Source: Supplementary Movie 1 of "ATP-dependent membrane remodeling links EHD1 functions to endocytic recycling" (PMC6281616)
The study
The authors ask what EHD1, an ATP-binding member of the dynamin family that works at the endocytic recycling compartment, does to membranes. Besides worm experiments and simulations, they add purified human EHD1 to artificial membrane tubes under a fluorescence microscope.

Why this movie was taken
It follows the tubes when EHD1 is flowed in together with ATP. There are no cells. The tubes are single-bilayer lipid tubes of varied radius, pulled out by buffer flow and settled on PEG-coated glass, to which they stick at some points. The lipids are DOPS, DOPC and p-Texas Red DHPE (40:59:1). Red is taken to be this membrane dye, whose brightness reports the amount of membrane at each point along a tube; protein is not shown in a separate colour. The matching figure uses EHD1-EGFP; whether the movie does is not certain. Assays were run at 37 °C with 1 mM ATP. Single panel; the printed clock runs from 0 to 180 s over 181 frames, about 1 s apart; whether 0 s is the moment of protein addition is not stated. Scale bar 10 µm.

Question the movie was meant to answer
Does adding EHD1 with ATP change the membrane tubes, and if so how, where and when?

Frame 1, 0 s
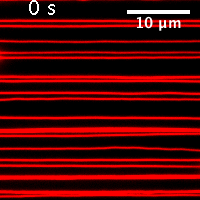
Each tube here is a single lipid bilayer rolled into a cylinder, held extended against its own bending elasticity and tension and pinned where it sticks to the PEG surface. The membrane is fluid, so lipids, including the Texas Red lipid, can flow along it and even out local differences. The 40% DOPS gives a strongly anionic surface, a stand-in for the charged cytosolic face of recycling tubules, which EHD1 can bind. In other work, EHD proteins bind ATP as dimers and assemble into ring-like oligomers on curved membrane. The experiment asks whether such assembly, with ATP available, reshapes the tubes by bulging, thinning or cutting them, and whether tube radius matters.

For now the tubes appear unremodelled: every one in the field runs unbroken, and membrane is spread nearly evenly along each, with no beads, constrictions or gaps in the close-up. Tubes differ from one another, the fainter ones probably narrower, because a narrow tube carries less membrane per unit length. The thickest lines could be wide tubes or several lying together, and their signal looks saturated, so small changes there could be missed. Slight bends suggest slack between adhesion points. Whether EHD1 has already bound cannot be told, since only lipid is visible.

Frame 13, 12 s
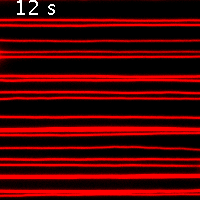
The tubes have not visibly remodelled in these 12 s. Each stays continuous, with the membrane dye still spread evenly along it and no lasting bead, thinning or break; the whole set shifts slightly together, which is drift rather than tube movement. The bilayer therefore holds its cylindrical shape under this illumination, so light damage alone is not cutting tubes on this timescale, a useful baseline for anything that follows.

The wavy tubes keep almost the same bends throughout. Freely slack stretches would be expected to fluctuate, so these are probably held by adhesion to the glass at or near the bends, which qualifies the earlier suggestion of slack.

EHD1 may not yet have reached the tubes, or it may be bound too sparsely to deform them. Assembly into oligomers probably needs a local build-up of protein and so could produce a lag, but lipid signal alone cannot separate these possibilities.

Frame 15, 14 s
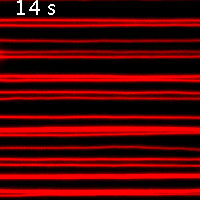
The tubes still show no remodelling: each stays continuous, keeps its bends and carries membrane evenly along its length through 14 s. All of them broaden and dim together at 13 s and largely sharpen again by 14 s, which is a loss of focus rather than tubes widening or losing lipid. Real swelling would have to draw membrane in from elsewhere along the tube, and it would hardly reverse within a second in tubes of every radius at once. The slightly fainter thin tubes at 14 s should therefore not be read as thinning.

A jolt from liquid entering the chamber could shift focus this way, so this may be when EHD1 and ATP arrive, but refocusing or stage movement would look the same. If it was the addition, the bilayers and their attachments to the glass withstood it, and EHD1 is only beginning to bind, with no deformation visible yet.

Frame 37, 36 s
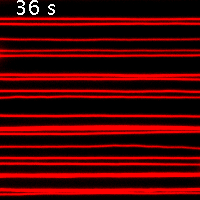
The tubes remain unremodelled through 36 s: each bilayer is still continuous, and none of the tubes, narrow or thick, shows a lasting bulge, constriction or cut. Their sharpness recovers by 15 to 16 s, softens again until 20 s, then returns in a single step at 21 s and holds. The faint narrow tubes regain brightness along their whole length at that step, which fits refocusing rather than membrane being drawn into them. Because focus is being reset in steps, the jolt at 13 s is a weak sign of liquid arriving and could simply have been another adjustment.

With sharper focus, some of the thick signals, such as the lowest, separate partly into neighbouring tubes, supporting the idea that several can lie together. The wavy tubes keep their bends, consistent with continued adhesion to the glass.

If the disturbance near 13 s was nevertheless EHD1 and ATP arriving, about 20 s of exposure has not visibly deformed the membrane. EHD1 is probably still too sparse or insufficiently assembled, though delivery could equally be later; lipid signal cannot distinguish these.

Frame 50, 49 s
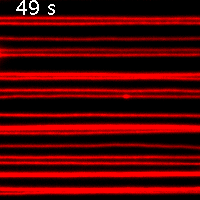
The first clear local membrane change now appears: one of the narrower tubes, still uniform at 45 s, carries a small bright bulge at 46 s. It stays at the same point and brightens although the whole field blurs, so extra membrane is really there. The blur has been building since about 37 s and explains the general dimming and the merging of close tubes. It also spreads a bright spot, so the apparent enlargement up to 49 s is not good evidence of growth. The tube stays continuous, but whether its flanks have thinned cannot be judged.

The bulge arises between one frame and the next, on one tube only. That suddenness fits a lipid vesicle or membrane lump landing on the tube somewhat better than EHD1 oligomers gradually widening the cylinder and drawing lipid from its flanks. In the authors' companion movie of free-standing tubes, bright membrane bodies ride along tubes before those tubes bead, so such arrivals do occur in this assay. Local EHD1 assembly remains possible, and a single bulge does not separate the two. If membrane debris is arriving with flow, EHD1 and ATP may be arriving too, though that is a guess.

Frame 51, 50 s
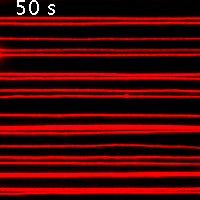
The single bulge persists as the field returns to focus, so it is a real local excess of membrane on this narrow tube and not a product of blur. In focus it looks smaller than at 49 s, so its earlier enlargement was largely blur. It has not moved along the tube, and the bilayer on both sides stays continuous.

The faintest narrow tubes, sharp again, are no longer quite even: membrane signal along them varies by about 3 to 4%, against about 2% in the sharp frames earlier. These shallow irregularities lie all along the tubes, including ones far from the bulge, and are just above the noise. They probably mark the first unevenness as EHD1 binds and assembles at many sites, although one sharp frame alone cannot prove that. In the brighter tubes the signal is close to saturation, so an equally shallow change could be hidden.

Any EHD1 action is therefore probably not confined to the bulge, which may have a separate origin as an attached vesicle. All tubes otherwise brighten and sharpen along their whole length, which is refocusing, and none is cut.

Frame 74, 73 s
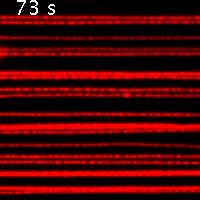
EHD1 now very probably remodels the membrane almost everywhere: nearly all the resolvable tubes change from even cylinders into chains of bulges joined by thinner membrane. The faint unevenness of the narrowest tubes grows steadily, shallow beads are present on nearly every resolvable tube by 54 s and plain by 58 s, and their contrast deepens until about 66 to 70 s. Beads keep the positions where they first appear, roughly 1.2 µm apart with moderate irregularity. They arise all along each tube rather than spreading from the first bulge, as expected if protein binds everywhere and assembles at many sites at once.

Membrane probably flows from the dimming stretches into the bulges. EHD1 scaffolds may hold the bulges wide, but protein-driven pearling could give similar spacing, and lipid signal does not show where EHD1 sits. Brighter tubes show beads later and the thickest show only rough edges; saturation hides shallow beads there, so the lag need not mean slower assembly.

The first bulge stays put and larger than the rest, and a landed vesicle remains the likelier explanation for it. No tube is clearly cut; blur at 73 s accounts for much of the late dimming and softens the gaps.

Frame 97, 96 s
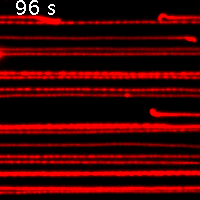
The remodelled tubes now break. One beaded tube is severed between 73 and 74 s, its ends already nearly 4 µm apart at 74 s. A second shows a dark nick at 91 s and a gap of over 4 µm at 92 s, and from 94 s the free end of a faint tube comes in from the field edge. The cuts follow beading, so fission probably occurs in thin membrane between bulges, where EHD1 assembly may squeeze the bilayer until it gives way. The exact site was not resolved, and light or tension could help rupture thinned membrane, though uncut tubes beforehand argue against light alone.

Such fast opening shows the tubes were under tension. Cut ends retract, lowering bending energy and tension, and gather membrane into thick, sometimes hooked tips. The first tube's ends move in bursts and pauses, probably as glass adhesions release, and one leaves the field by 96 s. The tips look closed, but their saturated signal would hide a small loss of lipid.

A thicker tube now has coarser, clearer bulges, so wider tubes respond too. The smoother look of some narrow tubes at 96 s fits the field's worsening focus and need not mean that beads are lost. No clear cut is seen in the thickest tubes.

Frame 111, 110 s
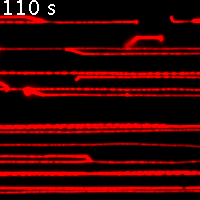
Fission now spreads through the field. At 97 s the faint tube already cut near the field edge is cut again, at 98 s another beaded tube breaks, and four more follow one by one at about 104, 106, 107 and 108 s. Staggered cuts suggest that bead-linked thin stretches fail independently, probably where EHD1 has stressed the bilayer most.

The twice-cut tube becomes a fragment with two free ends that shortens from about 25 to about 8 µm while brightening, as expected if its membrane is kept and the tube widens. Its ends swing sideways, so they are unattached. Other ends recoil quickly and then slow, several coming to rest against a neighbouring tube, where contact or glass adhesion probably holds them back. Retracted stretches look smoother, perhaps because returning membrane fills the thin links.

The first bulge stays put although its tube is cut far away, so it did not mark the fission site. Sharper focus from 101 s shows that uncut tubes still carry fine beads. The thickest tubes show no clear cut, but the lowest bundle has a small persistent dim notch, distinct by about 104 s, perhaps a break whose ends are held.

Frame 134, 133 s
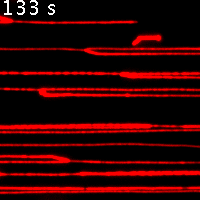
Fission now reaches the thick signals. At 113 s one opens into a widening gap that exposes an intact, beaded thinner tube, and a second begins to open at 124 to 125 s. This best fits severing of one tube in a bundle while its neighbour survives, although a wide tube collapsing locally to a tether is possible. The missing cuts there were therefore partly hidden, or later. The lowest bundle gains a second small notch at about 126 to 128 s, perhaps a cut whose ends are held by adhesion.

Cut ends keep shortening, usually fast and then slowly, several sliding along a neighbouring tube and thickening, so these contacts slow recoil rather than anchor it. Tension probably drives retraction, with attachments and any EHD1 coat resisting it. The top tube's end facing the gap barely moves and is probably pinned.

Two clearly beaded tubes remain uncut, so beading does not quickly commit a tube to fission; rupture probably needs further local thinning.

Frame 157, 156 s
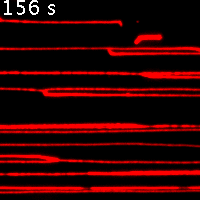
After the wave of cuts, the system mostly relaxes. Severed tubes keep shortening as slow slides of a few micrometres or less along their neighbours, with membrane kept in thick ends. One end swings off its neighbour at 148 s and touches it again by 152 s while still retracting, so this contact is reversible adhesion rather than fusion of the two bilayers.

Between 152 and 156 s the pinned top tube end snaps back and hooks, leaving a speck of membrane at its former tip. The bilayer therefore tore beside its adhesion, where thinning by EHD1 and pulling tension may both have helped.

Both notches in the lowest bundle widen beside an intact neighbour, supporting cuts with held ends. Some surviving tubes now carry fewer, longer bulges, probably because small ones merge through the fluid membrane. They remain uncut, as does the wavy narrow tube. The short fragment has almost stopped shortening, perhaps limited by bending stiffness, enclosed volume or an EHD1 coat.

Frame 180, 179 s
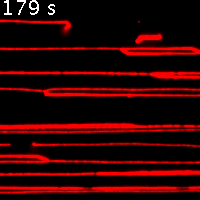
Fission still occurs near the end of the record: the wavy narrow tube, intact at 171 s, develops a local dim spot at 173 to 174 s that darkens over about 3 s and opens into a clear gap at 177 s, about 3 µm wide by 179 s. This late, isolated cut fits independent failure of each tube. It also opens more gradually than the first cut, either because membrane thins at that point before parting, or because a cut too narrow to resolve widens slowly while its ends are held. The tube kept only shallow unevenness by then, so any EHD1-driven thinning elsewhere was near or below resolution. One end stays at the break, probably adhered, while the other recoils into a bright tip; the tube's bends persist beyond it.

Elsewhere adhesion sets the pace of recoil. The top tube shortens slowly until about 173 s, then its end comes loose, swings out by 175 s and shortens by nearly 5 µm in two seconds. Another end retracts at roughly 0.2 µm per second while off its neighbour around 164 s, then slows several-fold after touching it again by 168 s, supporting contact as drag.

Beads on one surviving tube become less separated, as if membrane were refilling the links. ATP's role cannot be judged without an ATP-free comparison.

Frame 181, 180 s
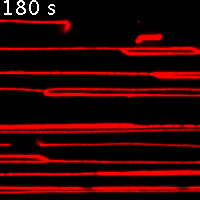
The newly cut narrow tube is still recoiling as the record ends: in one second its free end shortens a little further and swings sideways, while the opposite end stays at the break, still probably adhered. The swinging tip looks fainter and smeared, which fits a loose end fluctuating above the glass or moving during exposure better than lipid loss. The top tube's hooked end also shortens very slightly. No new cut appears, and the other ends and the fragment barely move, probably held by contact, adhesion or a spent driving tension.

Over the whole movie, the membrane stayed even until about 48 to 50 s, beaded along nearly every resolvable tube over the next ten seconds or so, deepened its beads for about ten more, then broke tube by tube from 74 s almost to the end. That order suggests EHD1 bulges tubes and strains the thin membrane between bulges until it fails. Protein position, ATP dependence and the exact scission sites remain unseen here.

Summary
EHD1 binds anionic membrane and, in other work, assembles into ring-like oligomers on curved bilayers (PMC9741607). Here, the fluid tubes stay even and unbroken for almost 50 s, so illumination alone does not quickly cut them. One isolated bulge appears within a second at 46 s, probably a landed vesicle. From about 48 to 50 s shallow unevenness appears on the narrow tubes; by 54 to 58 s nearly every resolvable tube is beaded along its whole length, and beads deepen until about 66 to 70 s, probably as lipid flows from thinning stretches into bulges where EHD1 assembles. Cuts follow from 74 s, with four between 104 and 108 s. Thick signals open at 113 and 125 s, probably as single tubes in bundles fail beside intact neighbours. Cut ends recoil, keeping membrane in thick tips, and adhesion to glass and neighbours slows them. Beads on surviving tubes coarsen and fade, yet one narrow tube still breaks at about 174 to 177 s. EHD1 probably strains thin membrane until each tube fails independently, helped by tension.

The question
Partly answered. The tubes clearly change: even at 0 and 36 s, beaded along their length at 58 to 73 s, severed and retracted at 133 and 180 s. Beading is nearly simultaneous and field-wide, whereas fission is staggered, tube by tube. Narrow, resolvable tubes show both clearly; saturation and bundling hide the response of thick ones, so this movie gives no radius limit (the authors' replies to reviewers report bulging on tubes below 25 nm in radius). The order supports EHD1 bulging tubes and then cutting them, probably through the thin links, as a later review describes for purified EHD1 with ATP (PMC13282721), but the scission sites were not resolved here. Neither protein position nor the moment of addition is visible, and there is no protein-free or ATP-free comparison, so causation and ATP's role rest on other experiments.

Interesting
First, beading begins across the field within about ten seconds, but cutting lags its onset by about 25 to over 120 s, and some beaded tubes survive. Assembly and scission may be separate steps, the second rare and random. Fairly confident about the timing, less about the cause. Test: image EHD1-EGFP with lipid, measure link radius and waiting times, and compare ATP, ADP and a non-hydrolysable analogue.

Second, beads first sit roughly 1.2 µm apart and hold their positions as they deepen. On one surviving tube they later coarsen from about 1.0 to 1.4 µm while their contrast roughly halves under nearly steady focus. This could be protein-driven pearling that relaxes, or scaffolds merging or disassembling. Bead fading is fairly clear, its cause uncertain. Test: vary EHD1 and tube radius, measure spacing, and wash out protein.

Third, cut ends repeatedly rest on and slide along neighbours, although anionic bilayers should repel. EHD1 might bridge membranes. One end detached and returned, favouring reversible adhesion there; fused junctions remain possible elsewhere. Tentative. Test: cut tubes by laser with and without EHD1, and label neighbouring tubes with different dyes to detect lipid mixing.

